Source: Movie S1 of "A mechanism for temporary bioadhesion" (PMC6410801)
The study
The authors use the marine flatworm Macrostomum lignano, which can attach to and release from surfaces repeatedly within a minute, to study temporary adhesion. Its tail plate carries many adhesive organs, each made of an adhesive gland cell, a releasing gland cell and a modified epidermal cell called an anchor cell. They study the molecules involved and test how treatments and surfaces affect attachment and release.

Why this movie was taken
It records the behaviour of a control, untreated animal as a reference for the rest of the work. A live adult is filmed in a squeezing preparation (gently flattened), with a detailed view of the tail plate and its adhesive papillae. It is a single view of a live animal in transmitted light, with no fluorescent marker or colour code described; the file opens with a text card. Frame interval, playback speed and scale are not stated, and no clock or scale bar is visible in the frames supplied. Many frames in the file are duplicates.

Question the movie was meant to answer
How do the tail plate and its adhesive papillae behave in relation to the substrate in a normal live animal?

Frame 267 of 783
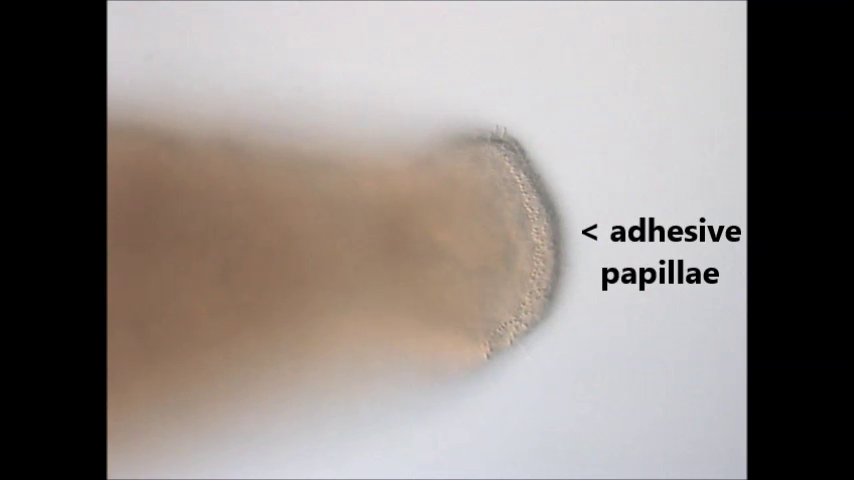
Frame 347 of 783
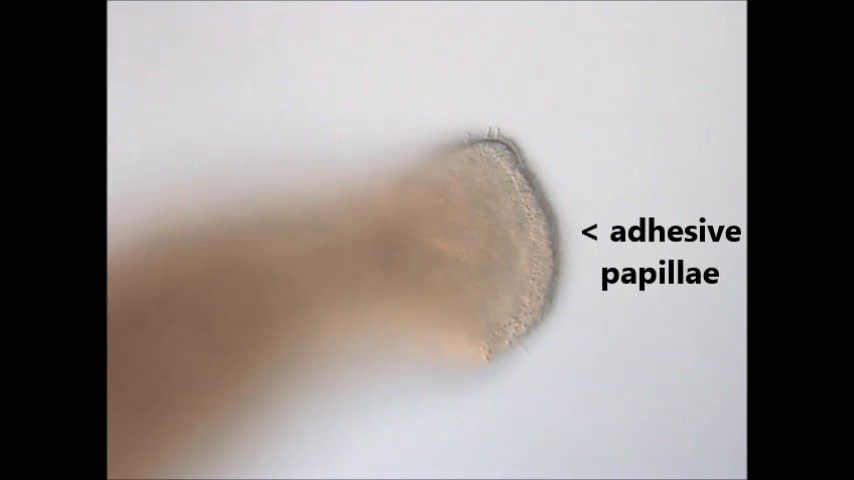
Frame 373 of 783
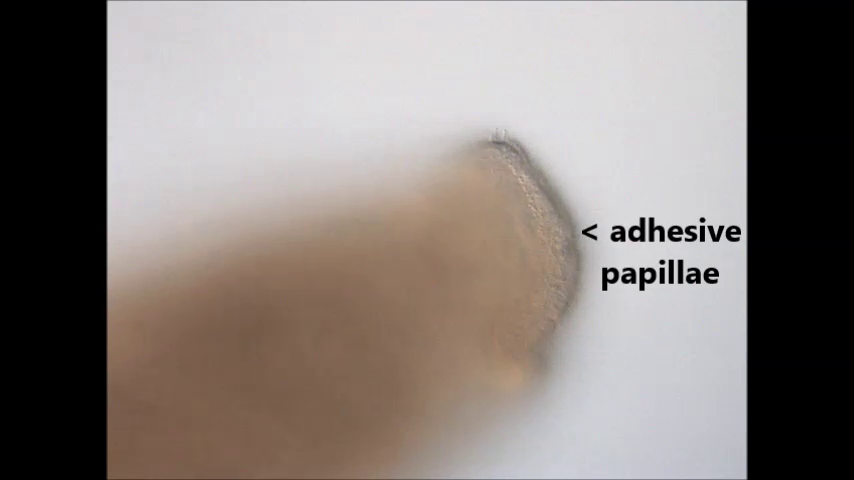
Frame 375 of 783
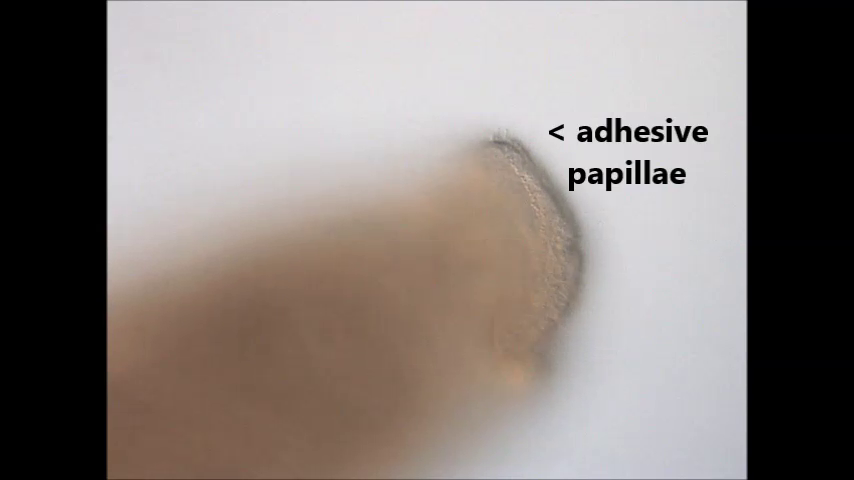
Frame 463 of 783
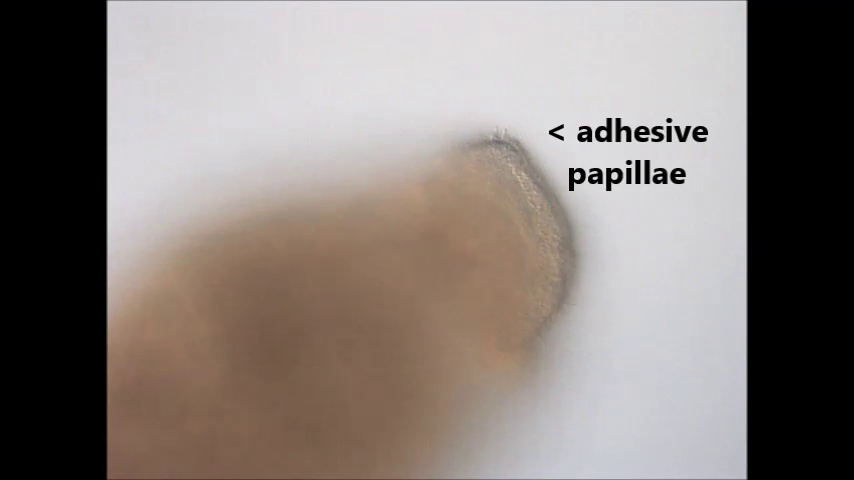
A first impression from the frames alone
A very small group of papillae may act as the main anchor and fail as a unit. Seen: the paired rods keep their spacing and nearly their place through several trunk swells, slimmings and bends, while the rear rim and opposite corner move more. They are still present at 749 and gone by 763, by which time that corner has left its position. The earlier closer notes place their joint loss at 757-759. Known from other work cited in the notes: only a few organs serve an attachment. Inference: a few drawn-out anchor-cell papillae carried most of the load. Their joint loss would then mean either a shared release trigger or a load cascade, in which losing one organ overloads its neighbour.

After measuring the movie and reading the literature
Paired flatworm tail papillae persist, then vanish
In one filmed attachment of a live flatworm, two stretched papillae at a corner of the tail plate stay visible through repeated body contractions and are gone within two frames as the plate leaves, but they shift with the plate rather than hold still, and whether they carry the load or let go as a unit cannot be told from this movie.

The tests this claim needs, real contact, load and footprints matched to the same attachment, cannot be run on this movie. One control that could be run went against my earlier idea of a stepped release.

The first reader saw two short rods hold at one corner of the tail plate while the rest moved, then vanish together, and read them as a main anchor failing as a unit.

The rods are real. They look like stretched adhesive papillae in profile, and the authors' label points at them from frame 375. They are visible from about 241 to 757 and gone from their place at 759; contrast falls from 8.0 to 0.9. This is one release event.

They do not hold still. In 3 of 3 tracked swells they travel 12-17 px and return, while mid1 travels 20-25 px. Tips shift as well as bases. By step they are no stiller than the lower arc. Sliding, tilting and a moving coverslip cannot be separated.

Before release the far corner and then the side rods lose sharpness, which suggested an order. But the far corner lost sharpness in four earlier episodes and recovered each time without release. Only 1 of 5 ended in departure, so the order is not established. The same data partly favour the first reader: the pair stayed visible in all four episodes while other parts blurred. That fits a small corner anchor, and equally fits a corner that simply stays in focus.

At 759 a comb of other papillae appears at the corner and one rod is still on the animal. The pair was not alone there, but load on its neighbours is unknown. Movement from 749 to 757 was about 1 px, which argues mildly against slow overload. A shared trigger is untested, because two losses inside two frames may be successive.

In S6, small corner groups sit at the authors' arrow up to departure in 3 of 3 departures seen by eye; joint loss cannot be timed there. The non-adhesive and release-blocked movies were not opened.

The paper reports sequential use of organs and a chemical release model. Figs 2 and 5 show many-dot horseshoe footprints that may pool attachments. Lengerer 2014 already reports that only a few organs serve one attachment, and that they stretch.

Verdict: persistence and abrupt loss are seen, stillness is not, and anchor, cascade and trigger are untested. High-speed contact imaging, with footprints stained after a single attachment, would decide.

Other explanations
1. The pair, or a very small corner set, was the main load-bearing anchor. About 0.35. For: the pair stays visible in 4 of 4 earlier episodes in which the opposite corner lost sharpness, and the plate leaves within 2-4 frames of its loss; the rods move less than mid1 in 3 of 3 swells; S6 arrows mark similar groups; 'only a few' organs is published. Against: the rods are no stiller than the lower arc by step and slide 12-17 px; papillae under the opaque rim cannot be seen or ruled out.
2. Mechanical cascade. About 0.05-0.1. Against: about 1 px of visible movement in 749-757 after larger swells were survived. Tension outside the frame is possible.
3. Shared trigger. Cannot tell: two losses inside one two-frame gap could be successive or simultaneous.
4. The rods only turn out of profile or focus. About 0.1 as the full cause: a rod remains on the animal at 759, displaced, but the corner does leave.
5. Stepped release across the plate (my earlier reading). About 0.15: 4 of 5 opposite-corner losses of sharpness recovered without release. They could be temporary lift-offs or plain defocus; these are not separable.
6. A moving coverslip explains the sliding. Possible; no fixed speck found.

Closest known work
Nearest: PMC4016567 (opened; Lengerer 2014): about 130 organs, 'only a few adhesive organs were used for one adhesion incident (Lengerer, pers. observation)', and organs slightly stretched when attached. Same: few, stretched papillae. Left as new: only the timing, that a visible pair disengages within one two-frame gap, 1 of 1 event, without a known cause.
PMC6410801 (opened, source): sequential use across attachments and a chemical release model; no release order within one attachment.
PMC8621496 (opened), PMC9229212 (opened), PMC4890501 (opened): nothing on subsets or joint release in the passages read.
PMC6745481: seen in search only.

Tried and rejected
A stepped order of release (far corner, side rods, pair) was my first reading. The control went against it: opposite-corner sharpness fell and recovered in 4 earlier episodes without release. It is withdrawn as a finding.
Fixed-reference matching gave false jumps to neighbouring papillae; replaced by moving templates. Step sums at fixed sites drift and are not used as positions. Opposite-corner tracks in large swells and the lower-arc tracks with NCC near 0.5 were not relied on. The fixed-speck search failed on compression texture. Duplicates: 7 of 289 steps among kept frames, not the 757-759 step. The label change at 375 inflates that frame difference. Whole-arc footprints were not taken as refutation because they may pool attachments.

